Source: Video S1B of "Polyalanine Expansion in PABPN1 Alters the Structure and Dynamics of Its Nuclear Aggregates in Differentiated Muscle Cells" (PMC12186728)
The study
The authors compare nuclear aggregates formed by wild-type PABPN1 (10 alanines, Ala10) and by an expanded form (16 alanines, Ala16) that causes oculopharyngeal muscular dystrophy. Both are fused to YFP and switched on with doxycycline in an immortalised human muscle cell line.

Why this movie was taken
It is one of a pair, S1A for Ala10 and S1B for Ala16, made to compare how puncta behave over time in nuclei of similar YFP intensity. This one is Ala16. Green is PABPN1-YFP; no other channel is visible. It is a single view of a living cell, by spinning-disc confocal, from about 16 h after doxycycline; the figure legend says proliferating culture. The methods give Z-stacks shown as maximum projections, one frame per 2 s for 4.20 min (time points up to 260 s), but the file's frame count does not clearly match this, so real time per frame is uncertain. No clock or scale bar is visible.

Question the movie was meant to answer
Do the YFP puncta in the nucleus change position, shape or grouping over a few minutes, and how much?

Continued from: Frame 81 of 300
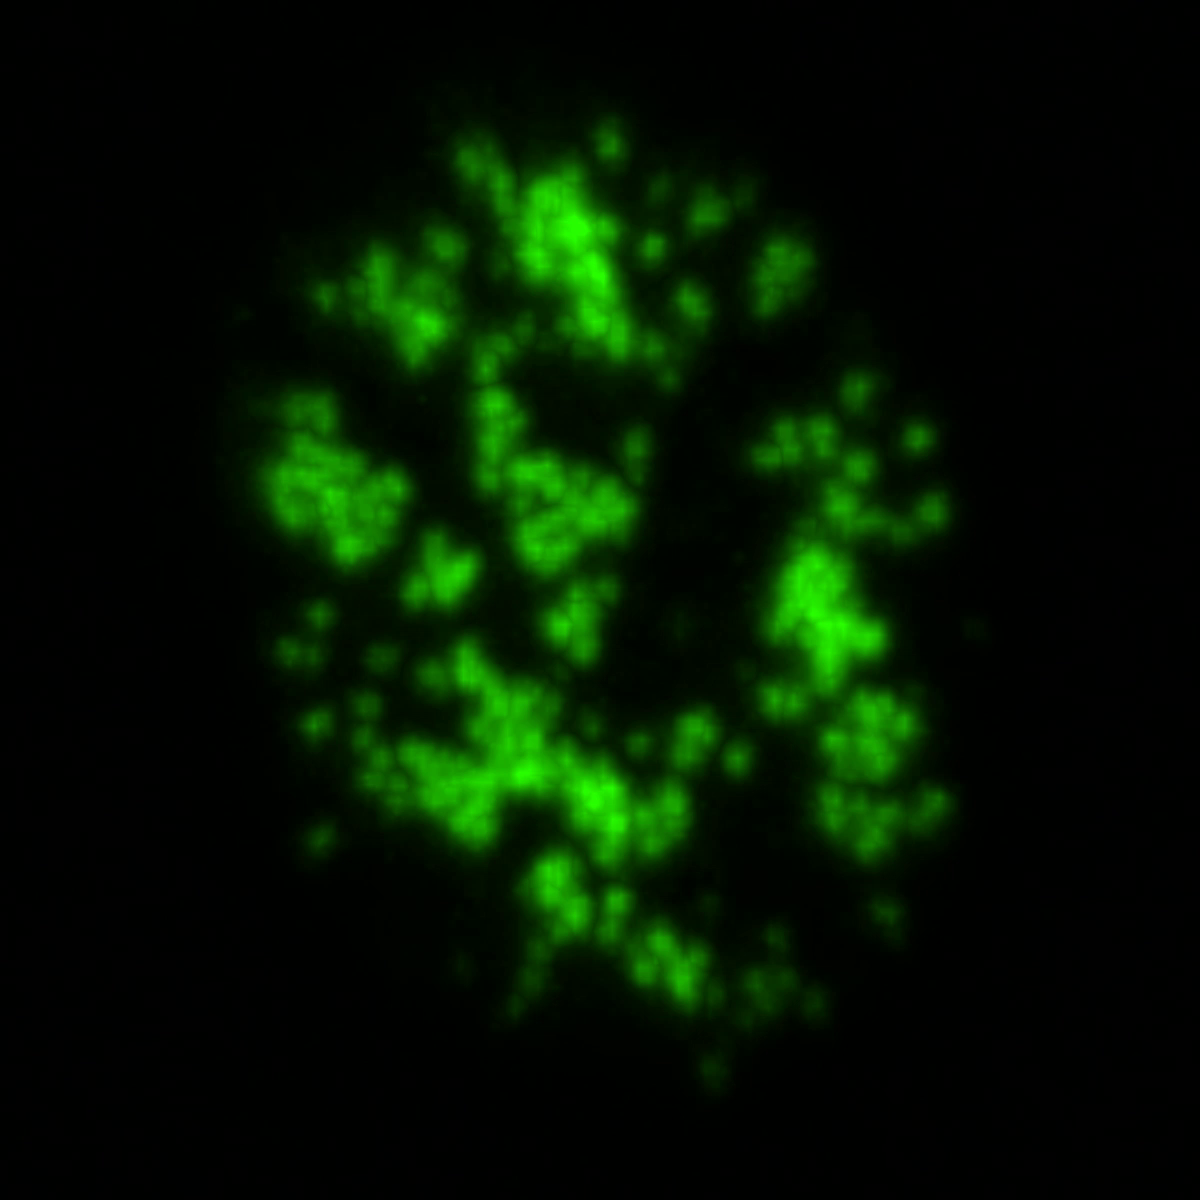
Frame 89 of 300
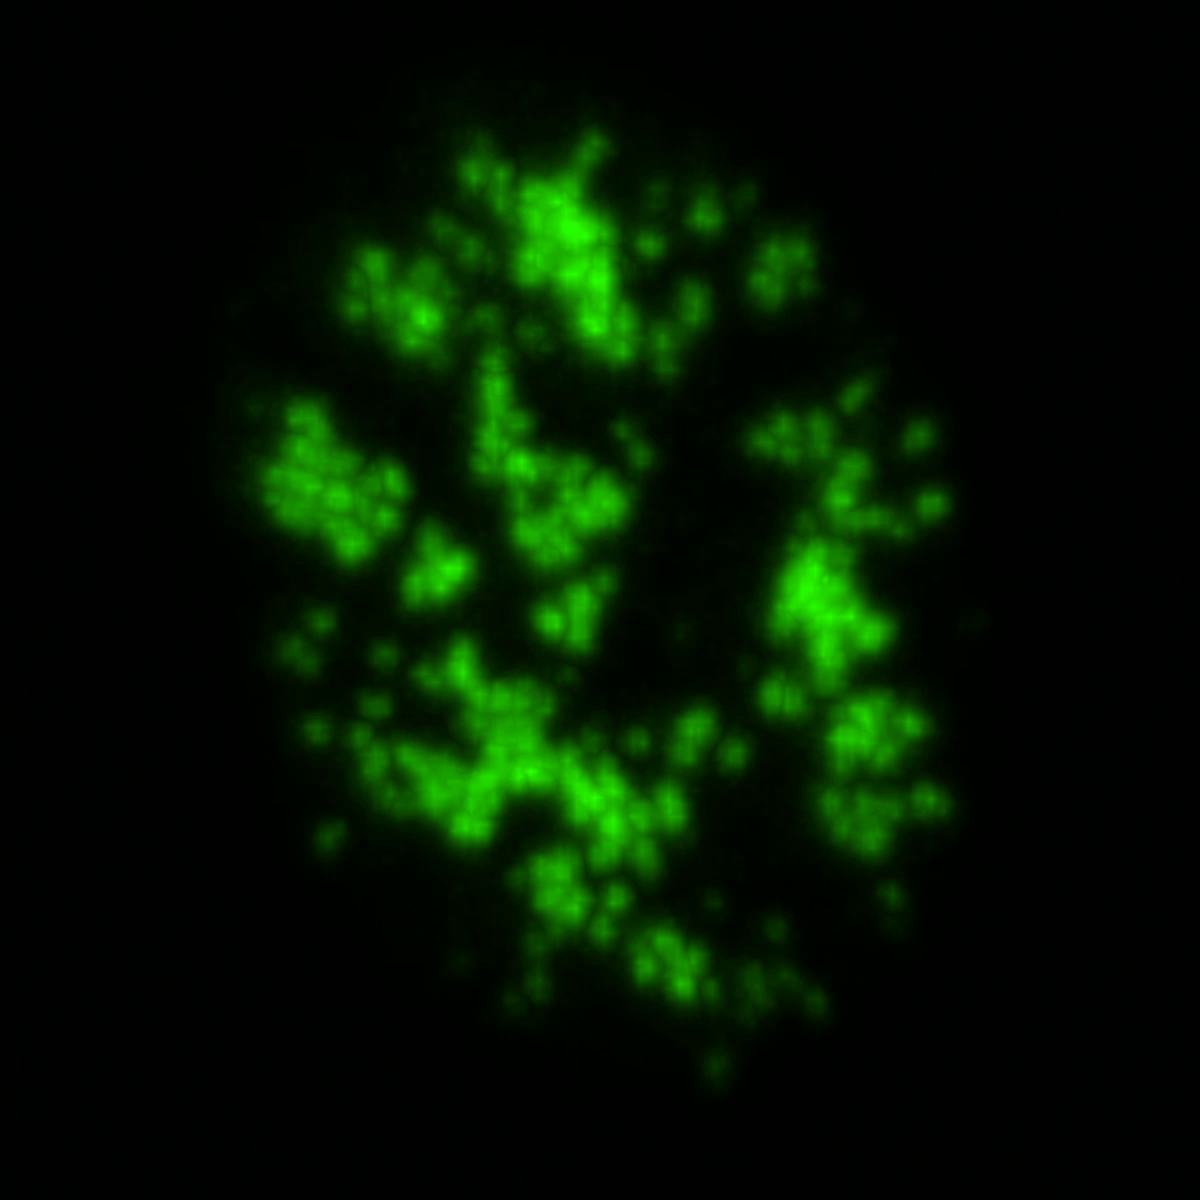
The Ala16 assemblies keep trading contacts at their edges, and the changes run both ways while the cluster cores hold. The chain's outer puncta swing back from the uppermost cluster, stand for several frames as a straight row of beads, then lean the other way. The chain ends as a tapered strand with dim puncta beyond its tip, its base still on the central cluster. The notch in the cluster at the left nuclear edge closes again, so that too was reversible flexing.

At the top of the nucleus, a separate punctum draws in and forms a short arm on the uppermost cluster, while the thin tail below the lower clusters breaks into dim puncta. The small body beside the central cluster resolves into two puncta, perhaps by turning in depth. The attached arm remains distinct instead of being absorbed, as expected if puncta stick without readily fusing, although projection could mimic the contact.

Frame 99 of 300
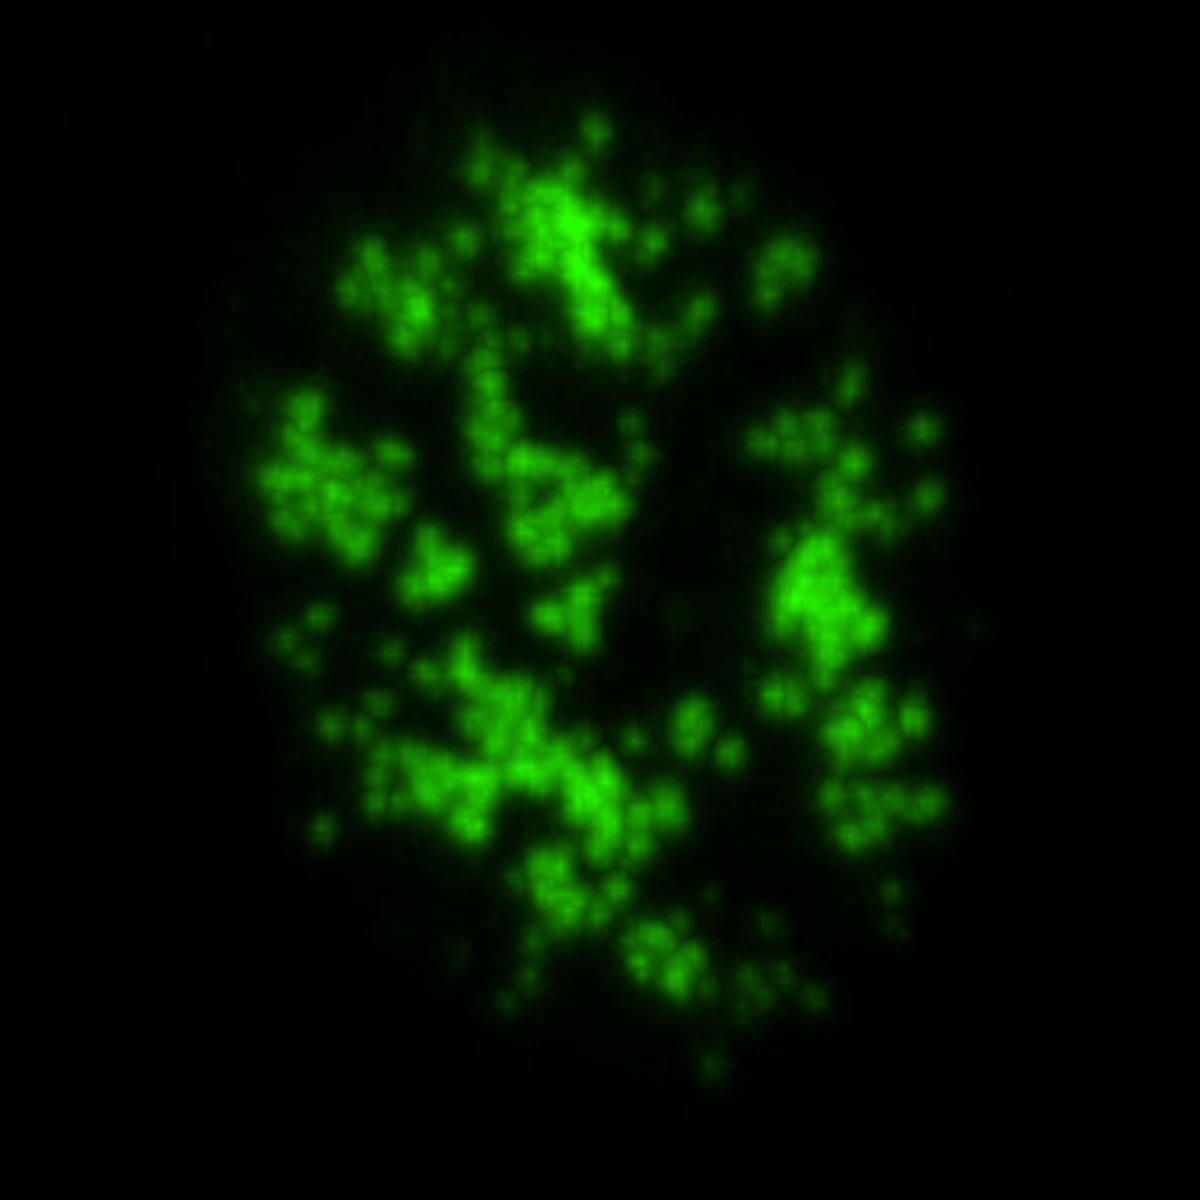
The Ala16 assemblies release puncta as readily as they capture them. The short arm on the uppermost cluster comes off again as a separate punctum just beyond the tip, so that attachment was brief and the punctum was never absorbed. Dim puncta between this cluster and the one up and to the left of the chain draw together, lie against the latter as an arm, then stand slightly apart. The chain shortens to a blunt stub, tapers again and ends longer, its dim outer puncta leading toward that same cluster while its base holds.

The central cluster also flexes inside: a gap widens between its upper bar and lower body, leaving a loop of puncta. A liquid-like body would tend to close such a gap, so this fits a loose adhesive network better, probably strained by thermal and chromatin motion. Tilting in depth could exaggerate the opening.

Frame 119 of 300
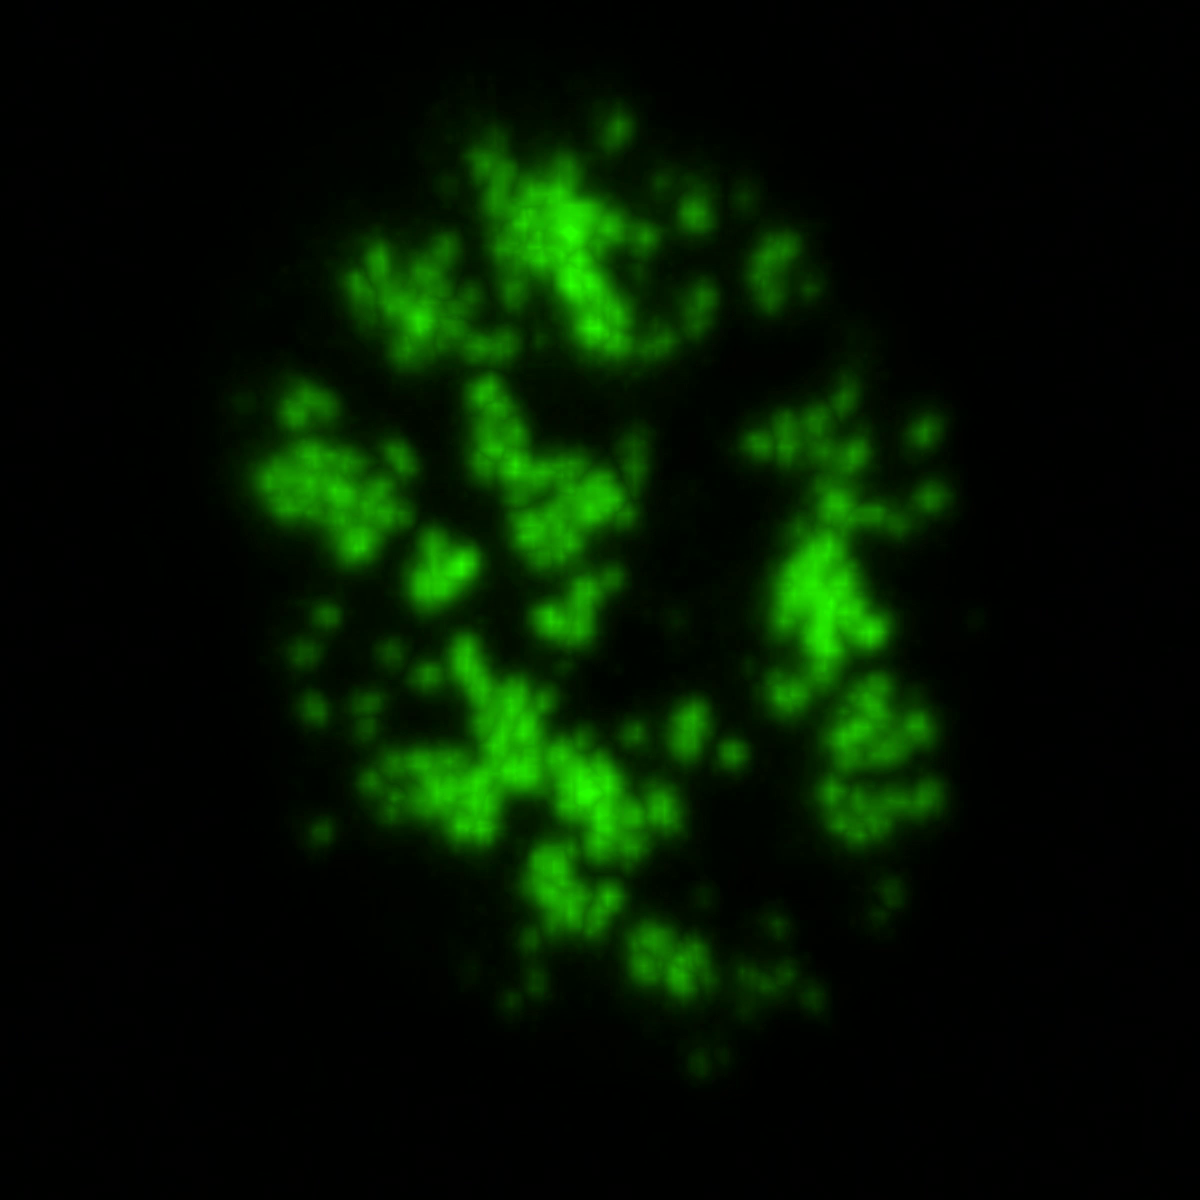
The Ala16 assemblies break contact at weak points and regain it elsewhere, so local connections change while the cluster cores stay put. The chain's dim outer puncta fan out, realign above the tip, then part from it as a small group that ends as a short arm along the lower edge of the cluster up and to the left. The chain keeps its base on the central cluster but now ends bluntly. This is a clearer change of partner than the earlier approaches, though overlap in depth could mimic the new contact.

The upper lobe of the cluster at the left nuclear edge, notched before, now separates progressively until a dark gap divides it from the body. Probably few adhesive contacts held this neck, and chromatin motion pulled it open. The loop in the central cluster narrows again without the cluster rounding or losing its grain, so its opening was reversible and, alone, weak evidence against liquid-like behaviour.

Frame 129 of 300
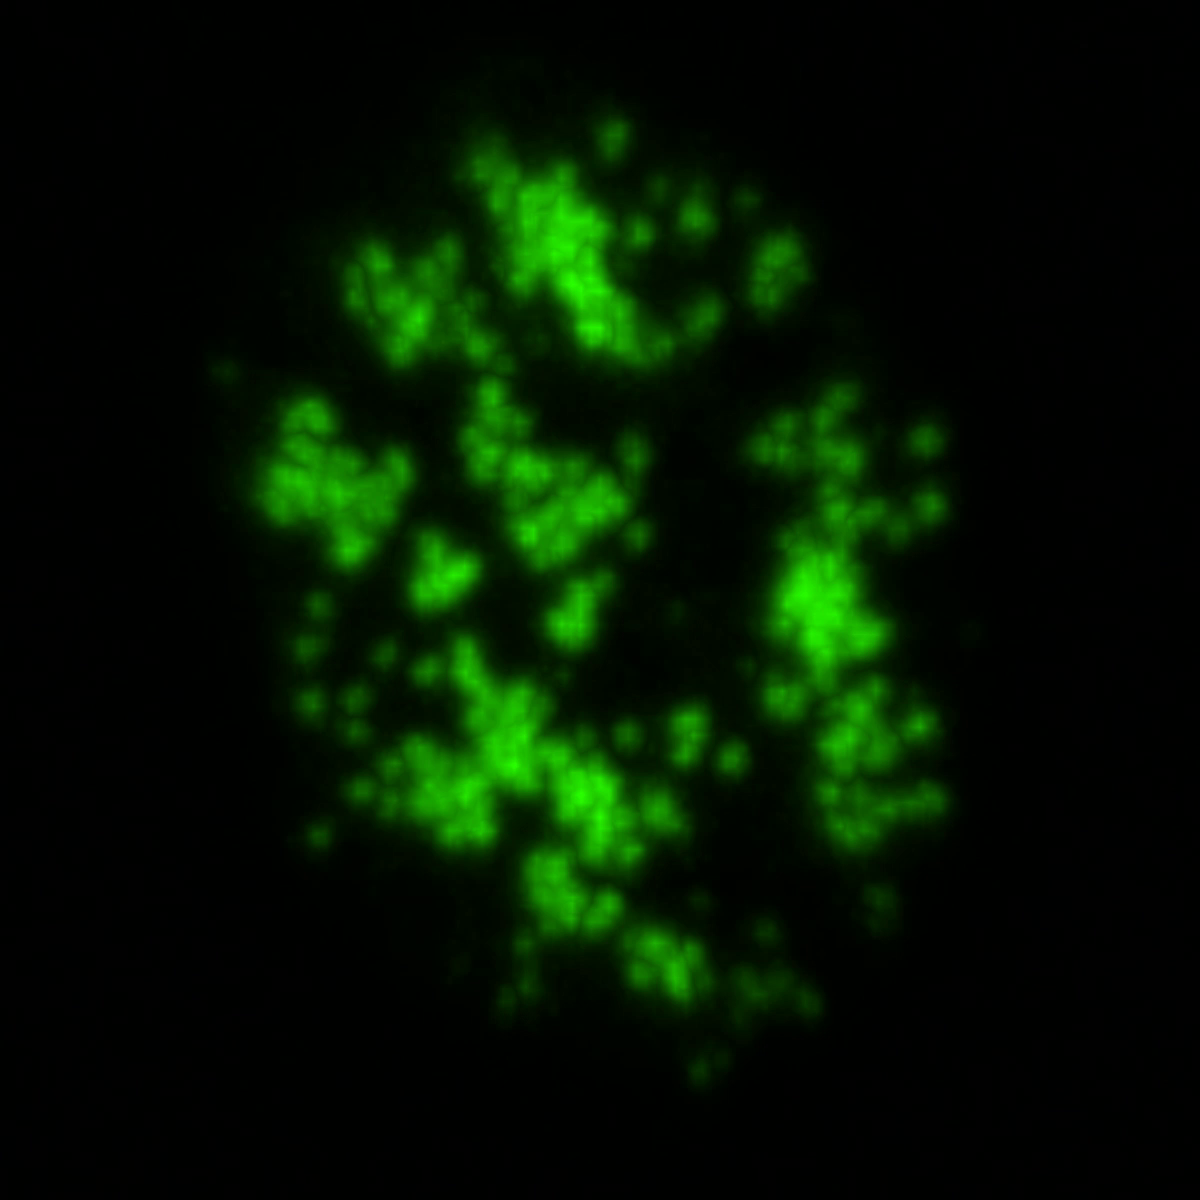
The Ala16 assemblies re-close contacts that had opened, so even a visible gap need not mean permanent detachment. The upper lobe of the cluster at the left nuclear edge, fully set apart before, settles back against the body as an arch joined mainly at one side, and the punctum on the cluster's inner side joins too. The earlier split was therefore reversible, although a notch remains and the contact is only partly restored. The small cluster beneath the central one runs through such a cycle: its side lobe becomes a nearly separate punctum, then packs back into a compact wedge.

Elsewhere contacts loosen. The short arm from the chain's former outer puncta breaks into dimmer beads that again lead toward the chain's tip, so that change of partner was incomplete. Puncta also stand apart at the margins of the uppermost and lower clusters. Separated pieces probably stay close because surrounding chromatin confines them, letting adhesive surfaces meet again, although tilting in depth could mimic some reunions. The rejoined lobe stays grainy, which suggests re-adhesion without merging.

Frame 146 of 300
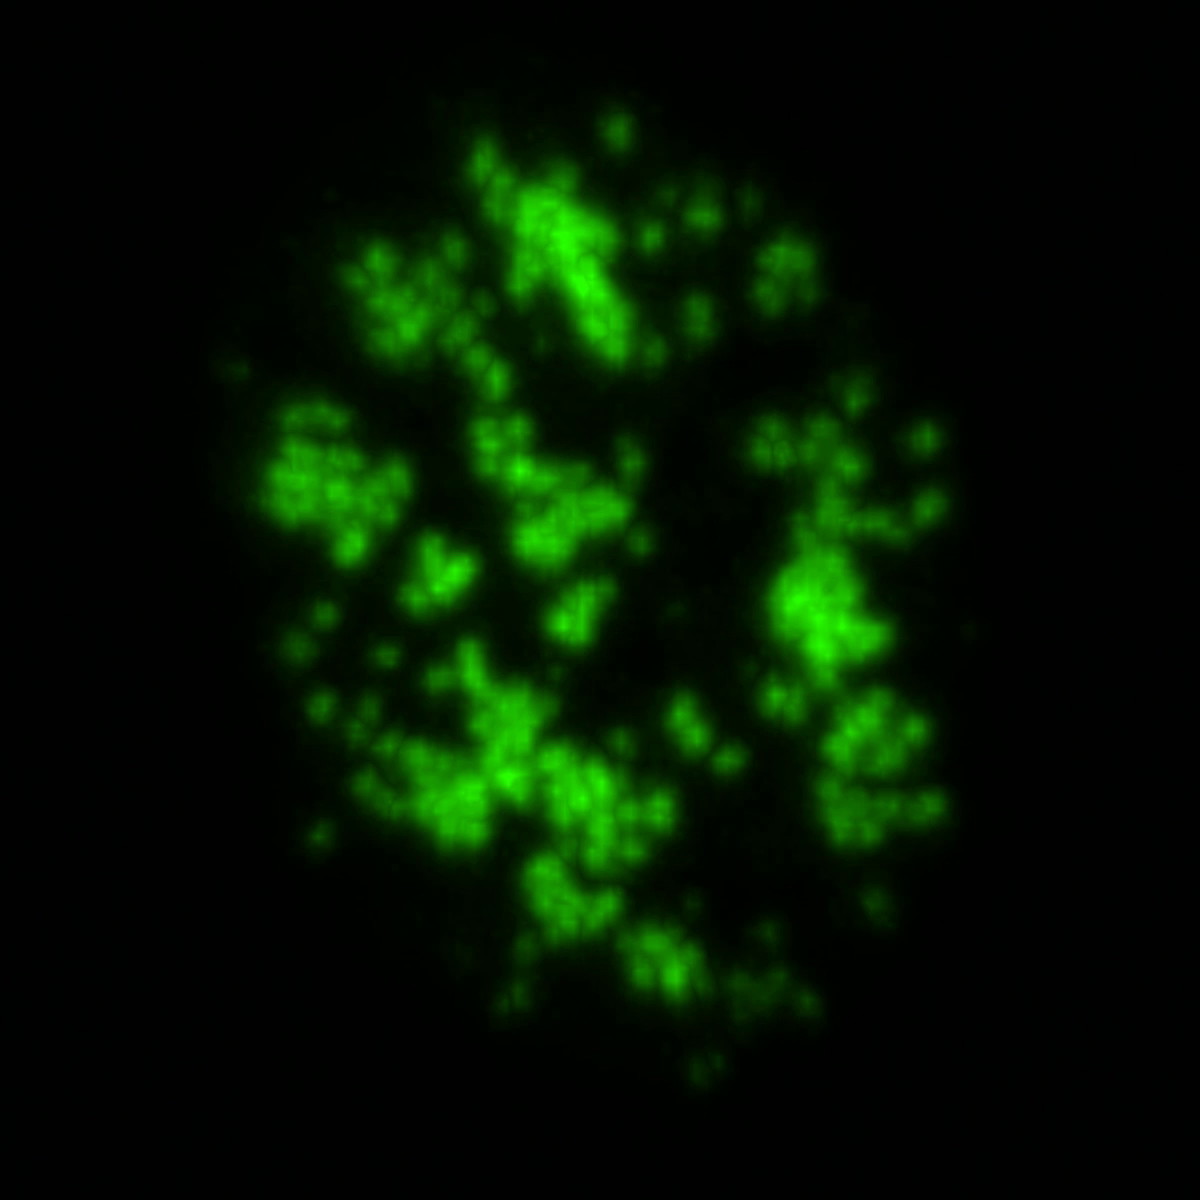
The Ala16 assemblies now loosen a larger piece: the chain's brighter end punctum, and not only the dim beads beyond it, begins to change sides. The dim beads first line up with the chain's tip until a nearly continuous strand spans the space to the cluster up and to the left. The strand then opens at its far side as the tip draws back, and the tip reaches out again. In the interval's last image the strand opens below the end punctum, where the signal falls to a little under half that of its neighbours, while the punctum lies against the beads as an arm of that cluster and the chain is left as a blunt stub. One image cannot show whether this is a lasting transfer. The break point shifts between similar weak contacts, probably whichever is strained most by chromatin and thermal motion, though tilting in depth could exaggerate the gaps.

The uppermost cluster's lower tail likewise extends into a curved hook reaching a neighbouring punctum, then loses it. Neither bridge thickens or pulls its clusters together, which again favours adhesion over liquid-like fusion.

